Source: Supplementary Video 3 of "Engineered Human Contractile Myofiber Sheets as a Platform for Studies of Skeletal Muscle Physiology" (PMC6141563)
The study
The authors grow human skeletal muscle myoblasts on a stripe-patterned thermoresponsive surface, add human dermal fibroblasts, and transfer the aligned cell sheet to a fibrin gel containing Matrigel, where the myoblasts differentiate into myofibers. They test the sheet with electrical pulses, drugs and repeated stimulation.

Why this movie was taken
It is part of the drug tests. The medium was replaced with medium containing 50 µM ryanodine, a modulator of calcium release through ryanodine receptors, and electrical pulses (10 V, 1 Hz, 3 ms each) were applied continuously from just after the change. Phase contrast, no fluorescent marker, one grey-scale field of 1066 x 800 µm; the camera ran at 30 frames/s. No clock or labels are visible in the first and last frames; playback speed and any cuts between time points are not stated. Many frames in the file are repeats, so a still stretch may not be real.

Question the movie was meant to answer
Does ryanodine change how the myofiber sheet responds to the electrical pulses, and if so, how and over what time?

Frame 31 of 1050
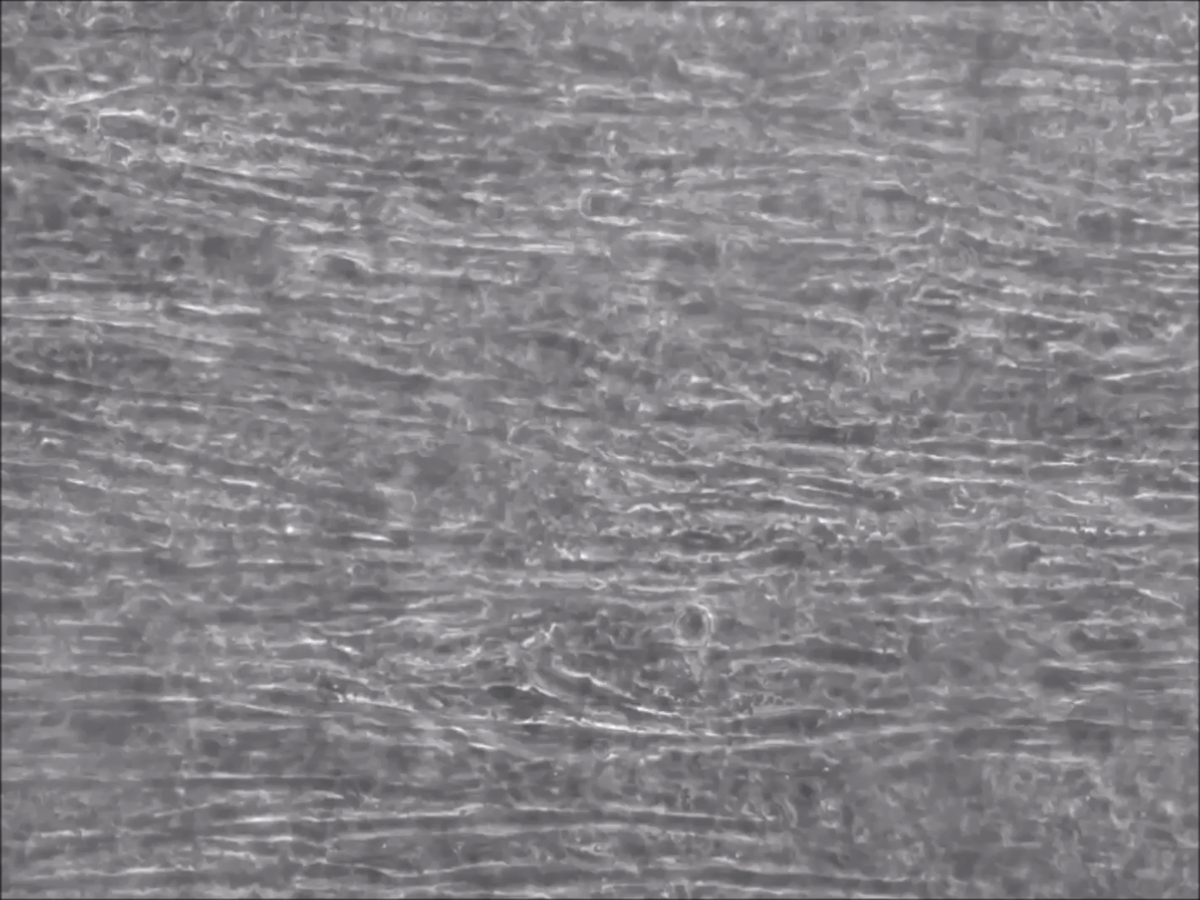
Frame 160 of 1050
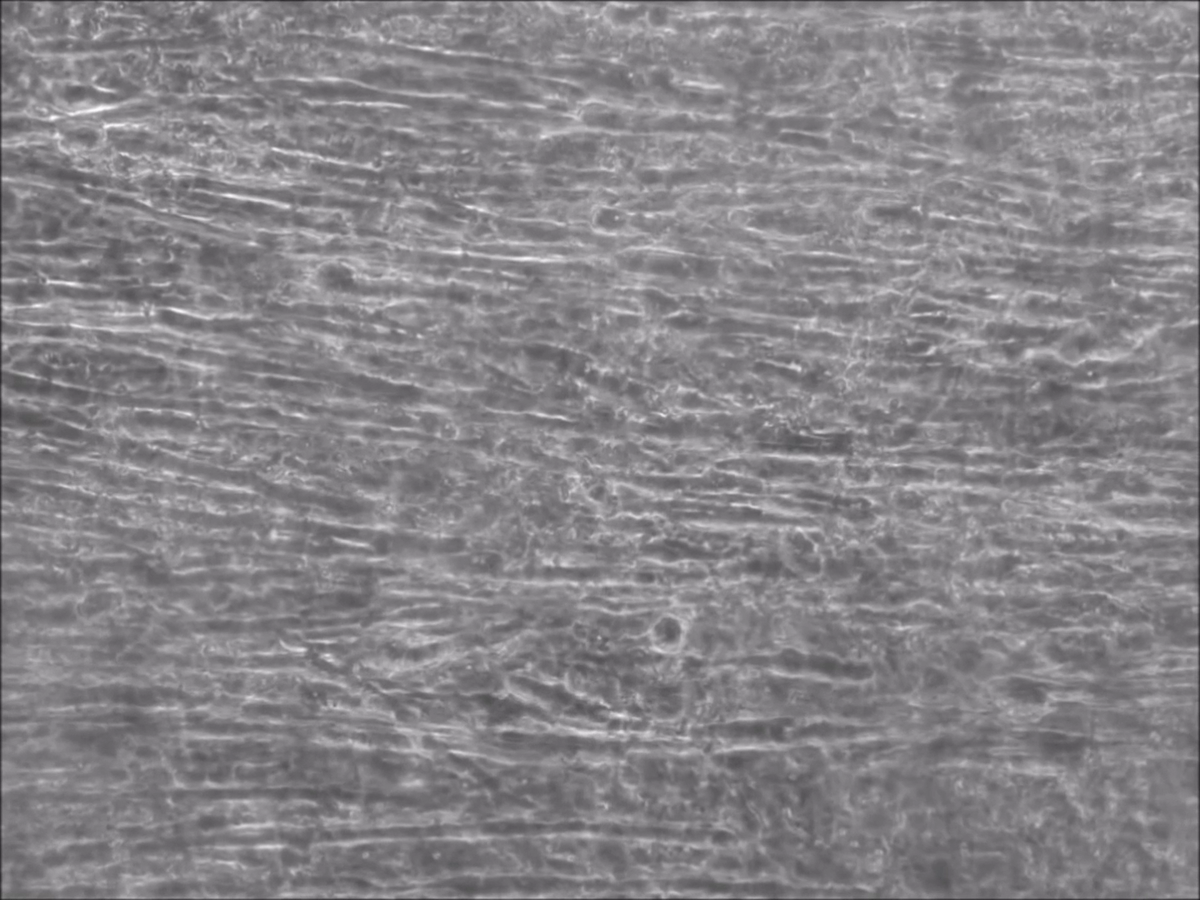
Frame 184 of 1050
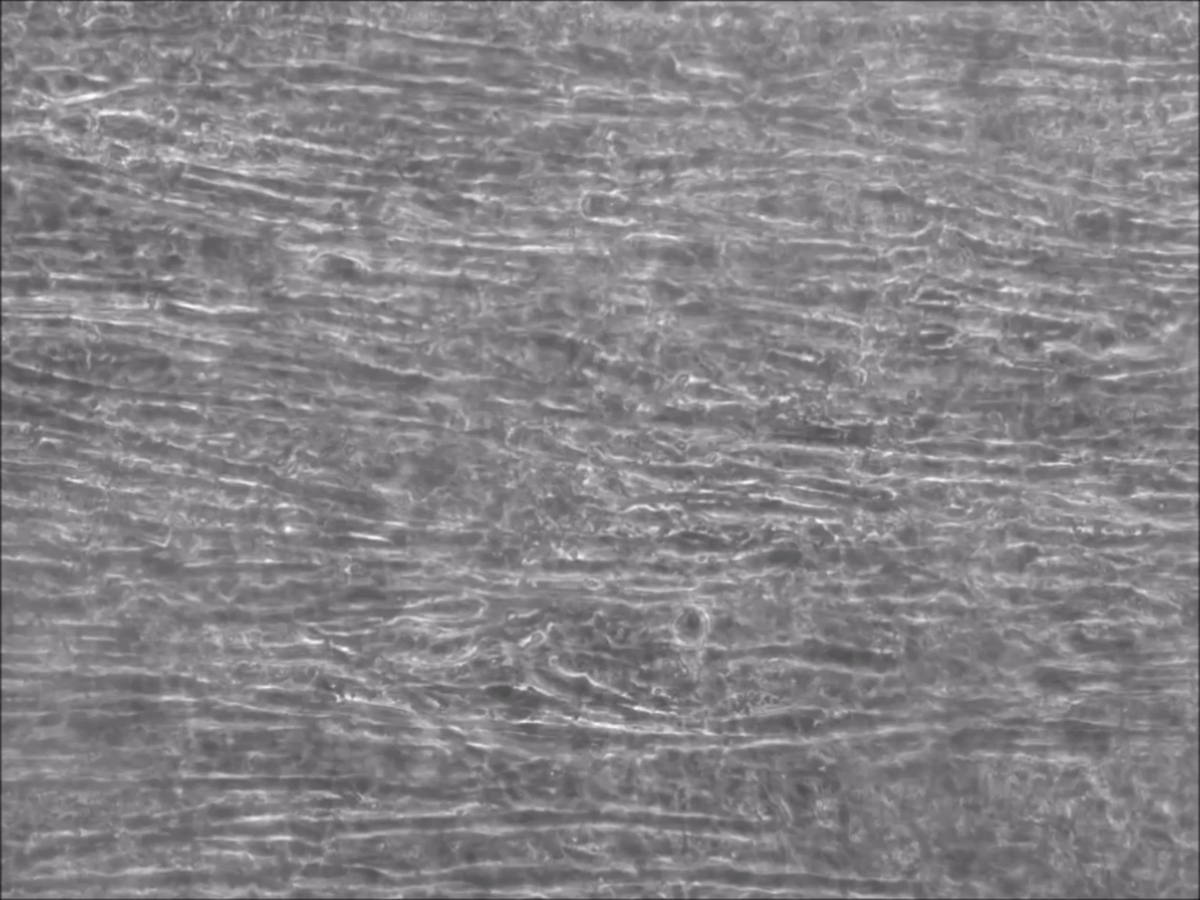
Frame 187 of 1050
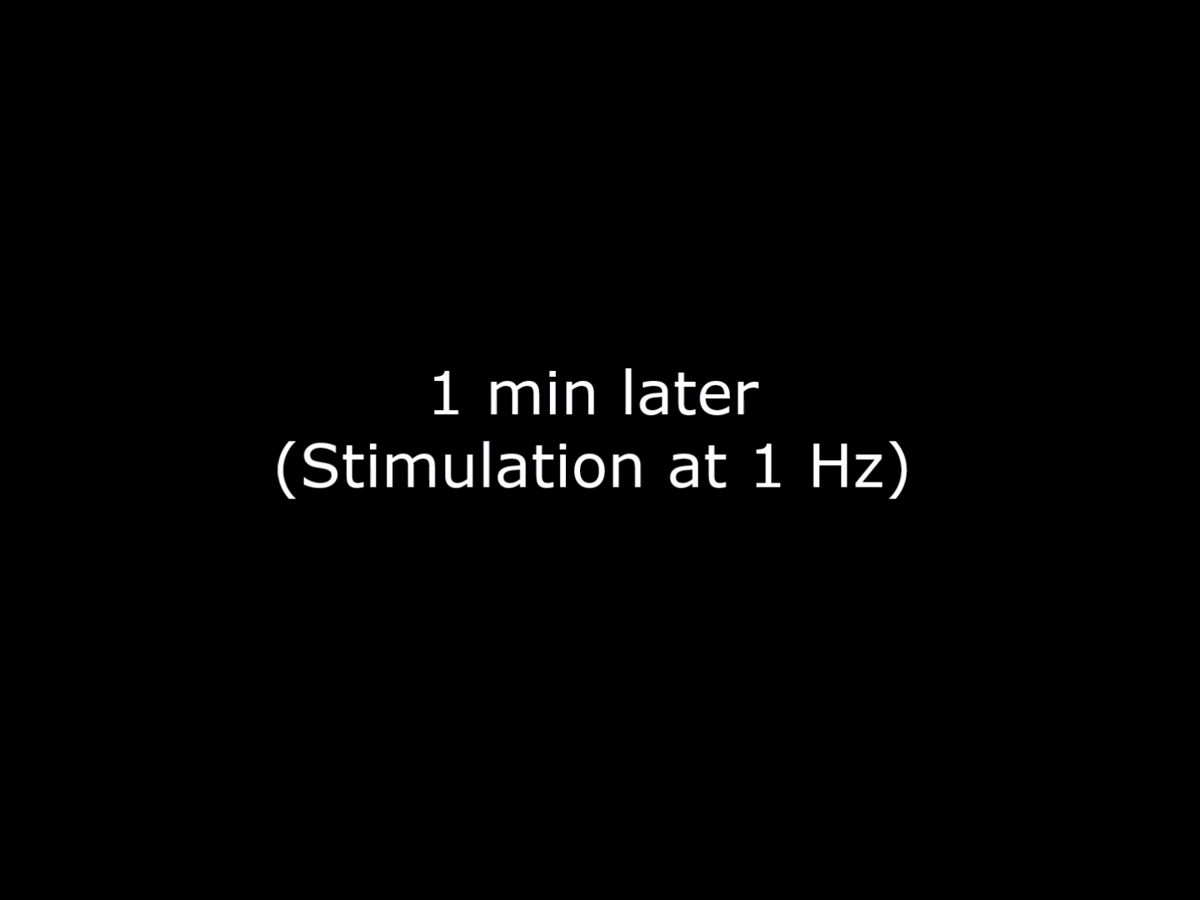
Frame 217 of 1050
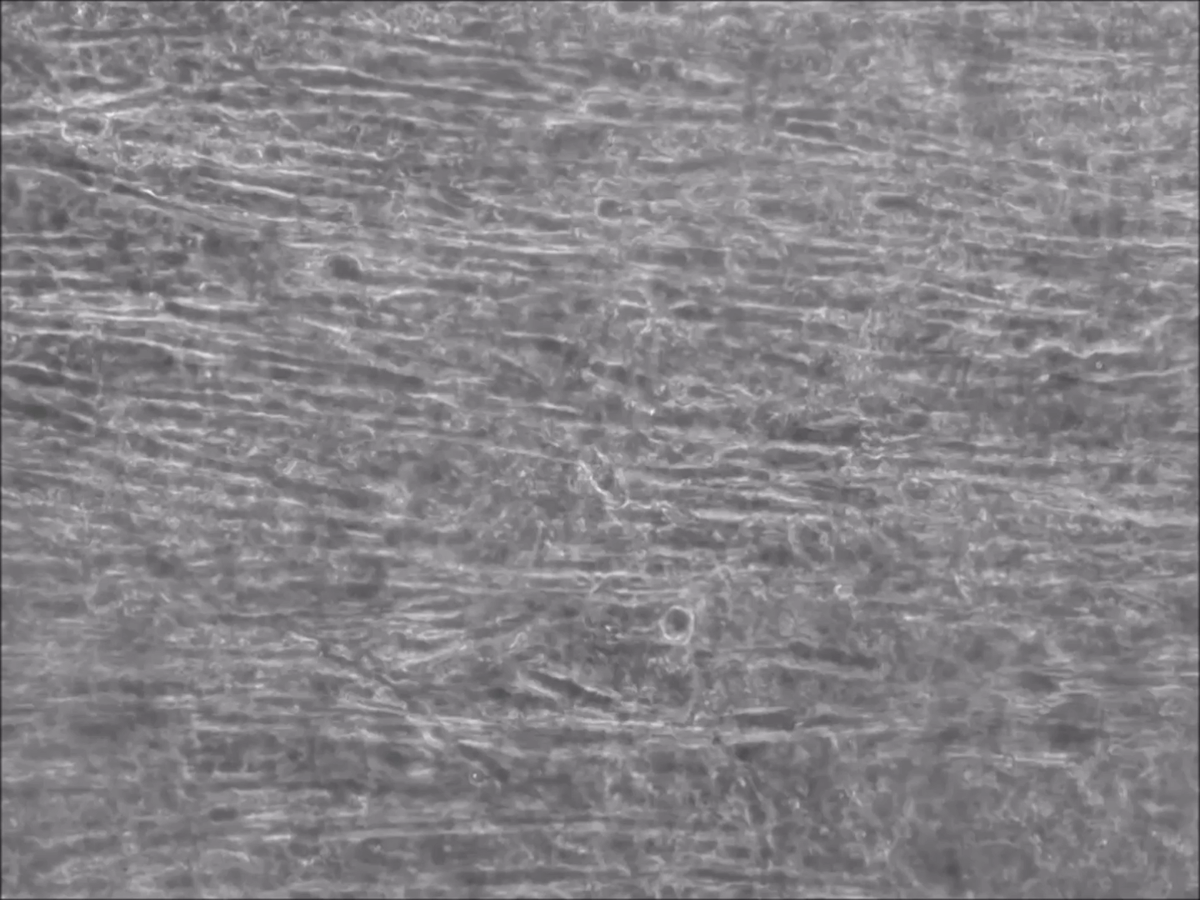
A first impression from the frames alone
The resting sheet keeps shortening as twitches vanish, ending at more than twice a full initial twitch. Seen: landmarks draw together by about 1.6, 1.7, 0.9, 0.5 and 0.3% in successive minutes, about 5% in all, while the first paced twitches shortened the same fibers by about 2.1%. Opposing lengthwise shifts exclude a plain stage offset. Established: micromolar ryanodine can lock RyR1 partly open, and sustained activation can exceed a single twitch. Inference: leaked calcium keeps crossbridges working after triggered release has failed. Two other causes could also hold the sheet short: ATP loss with rigor-like attached crossbridges, or gel that has set at the shorter length. The background asks only about the response to pulses, so a large change in resting length is a second readout.

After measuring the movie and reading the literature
Ryanodine-treated muscle sheet shortens as twitches fade
In the one ryanodine-treated human muscle sheet filmed, the sheet did not go slack as its electrically driven twitches faded but kept shortening for five minutes, ending about 4.7-5% shorter between beats, more than twice the shortening of one of its first twitches.

First, what cannot be tested: one ryanodine sheet was filmed, with no five-minute vehicle or unpaced sheet and no measure of calcium, force or ATP. The shortening is seen; its cause is inferred.

The paper reports that 50 uM ryanodine stops the twitches of a human myofiber sheet within five minutes and plots only beat displacement falling to zero. The movie shows a second change. In 5 of 5 one-minute intervals and 15 of 15 rest-frame pairs the field is shorter along the fibers at the later time: about 1.5, 1.7, 0.9, 0.5 and 0.3%, close to the first reader's numbers, with transverse strain under 0.3%. The total is about 5%, or 4.7% matched directly. First twitches shorten the same field by 2.1%, so the end state is about 2.2-2.4 twitches short. In the authors' other sheets a tetanus moves about 2.6 times as far as a twitch.

Three things tie the change to muscle activity. Pre-pulse length is flat in the first clip, then drifts within later clips at rates like those between clips. In four of five intervals the map resembles the twitch map, even with uniform strain removed. Relaxation slows two- to threefold as shortening develops. Drug-free rest length is steady over seconds in Video 1 and 3 of 4 panels of Video 4.

Some results pull the other way. The last interval hardly matches the twitch map and carries a common shift. The field also shears, as it does in a twitch. Relaxation is unfinished at each pulse, so a few tenths of a percent of the early steps may be summation. This sheet also lost its twitches faster than the plotted mean.

The best reading is a ryanodine contracture: calcium leaks through partly open channels while triggered release fails. Medium change or pacing alone is the rival that the missing control leaves open; rigor or gel setting could help hold the late state. Twitch loss is not merely lack of room, since twitches are about 95% gone at 3 min and the sheet shortens further.

The paper does not report resting length in the parts I read. Ryanodine contracture is classical knowledge, though no open paper showing it turned up. The nearest opened work is caffeine-evoked contraction in human myobundles. What is left is a modest, practical point: plotting only beat size hides this shortening.

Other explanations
1. Medium change, cooling or pacing alone (about 0.12). For: no 5-min vehicle control exists. Against: no drift in the first 5 s of pacing just after the change; steady rest length in drug-free paced clips, but these last only seconds.

2. Unfinished relaxation and summation at 1 Hz as the main cause (about 0.1; likely a minor contributor early). For: relaxation slows and length is still recovering at the next pulse; the paper sees a baseline lift at 2 Hz in untreated sheets. Against: fitted recovery is about 0.2-0.6 points, not 5; at 4-5 min twitches are 0.03-0.05% yet the sheet stays short. A very slow component cannot be excluded.

3. Rigor from ATP loss as the starting cause (about 0.06; more plausible late). For: would end twitches and hold the sheet short. Against: shortening starts while twitches still relax. ATP not measured.

4. Gel set at the shorter length as the cause (about 0.04). Against: a passive gel would not copy the twitch map; it could fix a length reached actively. Not tested by washout.

5. Stage drift, focus, magnification or splice (about 0.02). Against: axial convergence with small transverse strain, reverse matching agrees, within-clip drift agrees with between-clip steps. A common shift is present and is largest relative to strain at 4-5 min.

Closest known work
Nearest opened: PMC4337710 (by keyword), human engineered myobundles. Same: a RyR-opening drug causes calcium release and contraction in engineered human muscle. Differs: caffeine, not ryanodine; no resting shortening with twitch loss in the passages read.

PMC1175794 (opened): human muscle bundles; caffeine and halothane contractures enlarged by SERCA block. Same: RyR-linked contracture in human muscle. Differs: biopsies on a force transducer, no ryanodine dosing in passages read.

PMC7204063 (by keyword): review citing ryanodine-induced calcium release in cultured human myotubes (title only). Differs: no mechanics.

PMC3896768 (by keyword): nothing on ryanodine contracture in the passages returned.

From memory, not tested: ryanodine contracture of mammalian skeletal muscle and a partly open RyR1 at micromolar doses are classical. My 10 searches did not return an open paper showing it.

Left as new: only the time course and size of this shortening in one engineered sheet, beside twitch loss.

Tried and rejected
Focus, magnification and stage artefact: rejected by small transverse strain and reverse matching. Splice offset alone: rejected by within-clip drift. Strain of twitch and tetanus in Video 1: tracking failed at large fast motion (correlations 0.32-0.35, wrong signs), so those values are not used; only rest frames (0.83-0.99) are. Video 4 upper-right panel: tracking failed (r down to 0.24). A check ran out of memory and a check returned nothing; both were redone. Ceiling as the only cause of twitch loss: not sufficient.

